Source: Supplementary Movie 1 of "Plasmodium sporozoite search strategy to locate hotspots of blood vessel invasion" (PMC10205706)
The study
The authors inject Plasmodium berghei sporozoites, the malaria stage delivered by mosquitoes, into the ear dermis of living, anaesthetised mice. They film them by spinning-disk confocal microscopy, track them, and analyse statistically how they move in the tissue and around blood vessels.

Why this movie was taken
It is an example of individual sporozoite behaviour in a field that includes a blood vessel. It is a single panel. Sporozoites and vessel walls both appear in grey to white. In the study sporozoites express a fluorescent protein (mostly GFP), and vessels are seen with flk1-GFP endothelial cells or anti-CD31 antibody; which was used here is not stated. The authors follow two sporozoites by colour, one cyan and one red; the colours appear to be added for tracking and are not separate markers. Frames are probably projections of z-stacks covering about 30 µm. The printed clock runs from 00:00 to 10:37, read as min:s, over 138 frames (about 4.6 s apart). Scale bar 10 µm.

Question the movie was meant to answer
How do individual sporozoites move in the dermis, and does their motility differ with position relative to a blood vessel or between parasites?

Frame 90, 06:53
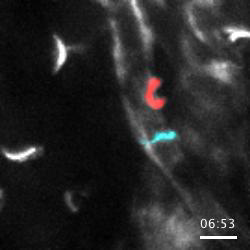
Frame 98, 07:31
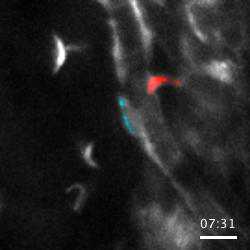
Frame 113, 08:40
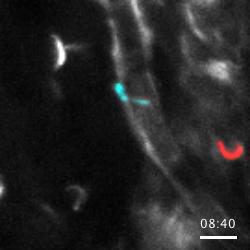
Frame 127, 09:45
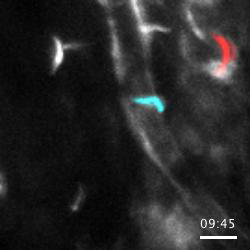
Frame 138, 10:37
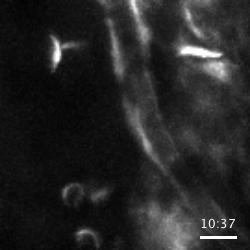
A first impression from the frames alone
The wall breach may be the slow constricted passage, and the later vanishing only detachment into flow. Frames: from 08:40 to 09:41 the body passes a fixed, very thin gap just inside the near wall, bulk first behind it and then ahead of it. From 09:45 to 10:27 the cell is thick and freely bent inside the vessel outline, swings, speeds up and is gone at 10:32, with no constriction seen in the last minute. Inference: the barrier could have been crossed about a minute before the loss, leaving an adherent cell in the lumen or beneath the endothelium. The notes use 'not swept away' as evidence against entry, but no frame shows that this vessel was perfused, and an adherent cell or a stalled capillary would look the same. Against this, the same cell showed an early waist and still reappeared outside the wall at 07:31.

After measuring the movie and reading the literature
Parasite threads vessel wall, then vanishes later
A malaria parasite squeezed for about 75 seconds through a thin gap at a skin vessel wall and vanished about 50 seconds later, but three of the four such squeezes seen here were not followed by loss, so a squeeze alone does not show entry into the blood.

The first reader saw an invading malaria parasite pass slowly through a thin gap at a vessel wall, rest inside the vessel outline for about a minute, then vanish. The observation holds. From frame 110 to 126 (about 75 s) the body moves past a neck just inside the near wall. The neck keeps its place while the part beyond it grows from 0.34 to 0.78 of the cell's light, and it is only 0.17-0.35 as bright as the bulks beside it. It shows in raw luminance, and vessel and tissue barely drift. The cell then lies thick and bent at 0.08 um/s, swings at about 0.37 um/s in frames 135-136 and is absent in frame 137, some 42-56 s after clearance.

The interpretation cannot be tested directly, since depth, lumen, basement membrane and flow are all unlabelled. It does meet a control within the movie. The same parasite made two earlier necked passages on this wall stretch (frames 18-25 and about 40-76), and the red parasite one (52-60) (views 6, 9). None of these three was followed by loss. Red returned clearly to tissue (view 13). Cyan, after the second, poked out past the near wall and lay along its outer margin (views 6, 7); after the first it returned to the near wall, side unclear (view 9). So 1 of 4 necked passages was followed by loss, and a neck alone does not report entry. A similar overhang past the far wall was measured in two of the three earlier episodes, and a swing at up to 0.91 um/s followed an unsuccessful passage.

I favour, at about 50%, a reversible squeeze at an outer vessel layer with the true breach close to the loss. This is inference. Against it, the final neck is the deepest (earlier minima 0.38, 0.49, 0.62) and alone preceded loss; two earlier necks are weak. The reader's account keeps about 32%. The reader's caution over flow is fair: I could not read flow.

Supplementary Movie 2 shows similar shifts by eye, untracked and untimed.

The paper scores invasion by flushing, describes failed attempts and probing, and says some parasites moved briefly inside before being carried off (Fig. 1; Fig. 4). Figs 2 and 3 were not opened. Hopp 2015 and 2021 give the same scoring and frequent failure. What remains is modest: in one field and two parasites, constriction preceded both loss and non-loss.

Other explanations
1. First reader's reading: the final neck WAS the endothelial crossing and the cell then stayed attached in the lumen for about 50 s (about 32%). For: deepest neck; the only one followed by loss; no constriction afterwards; the source says that in a minority of invasions cells 'shortly moved inside the vessel (<15 um)' before being carried away. Against: 3 of 4 similar passages were not followed by loss; about 1 um overhang past the far wall; no lumen label.
2. The cell or cells entered the lumen more than once and came back out (about 7%). Would keep the neck as endothelial crossing in all four. Not excluded, since flow is unmeasured.
3. Projection effect of a body curving steeply in depth around the vessel (about 8%). For: maximum projection. Against: neck fixed for 10 frames while light transfers past it.
4. Disappearance is a label or focus event (about 3%). Against: no unpainted cell in the vessel at 137-138; the bright cell at upper right was already at the frame edge in 136 with cyan still present. A vessel stalled before the loss cannot be excluded.

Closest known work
Nearest opened: the source itself, PMC10205706 (repeated probing, failed attempts, short movement inside before flushing). Next: PMC4594146 (Hopp 2015, opened): constrained movement around vessels, often 'without successful entry', entry scored by sudden speed-up or visual entry and disappearance, basement membrane gaps and pericytes suggested as entry sites. PMC8033530 (Hopp 2021, opened): circling of vessels and the same scoring. PMC12606807 (2025 review, opened): no account of constricted vessel passage under the searched words. PMC8247013, PMC6728024: search hits, not opened. Amino 2006 full text not read. Left as new: only that a constricted shift at the wall can precede both loss and non-loss, with one timed delay; passages were read by keyword, so earlier description cannot be excluded.

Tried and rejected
Drift (<=0.3 px on vessel and tissue). Paint gap (neck in raw luminance). Repeated frames (minimum difference 4.0 from frame 101 on; none below 1.5 anywhere). Flow from frame-to-frame noise: 6.08 in the vessel v 6.02 in tissue, uninformative and uncalibrated. Colour-only neck ratio replaced by luminance. The neck finder fails where bodies fold or overlap (red before frame 50, cyan after 126). Cyan reappearing elsewhere: candidate already entering at frame 136.

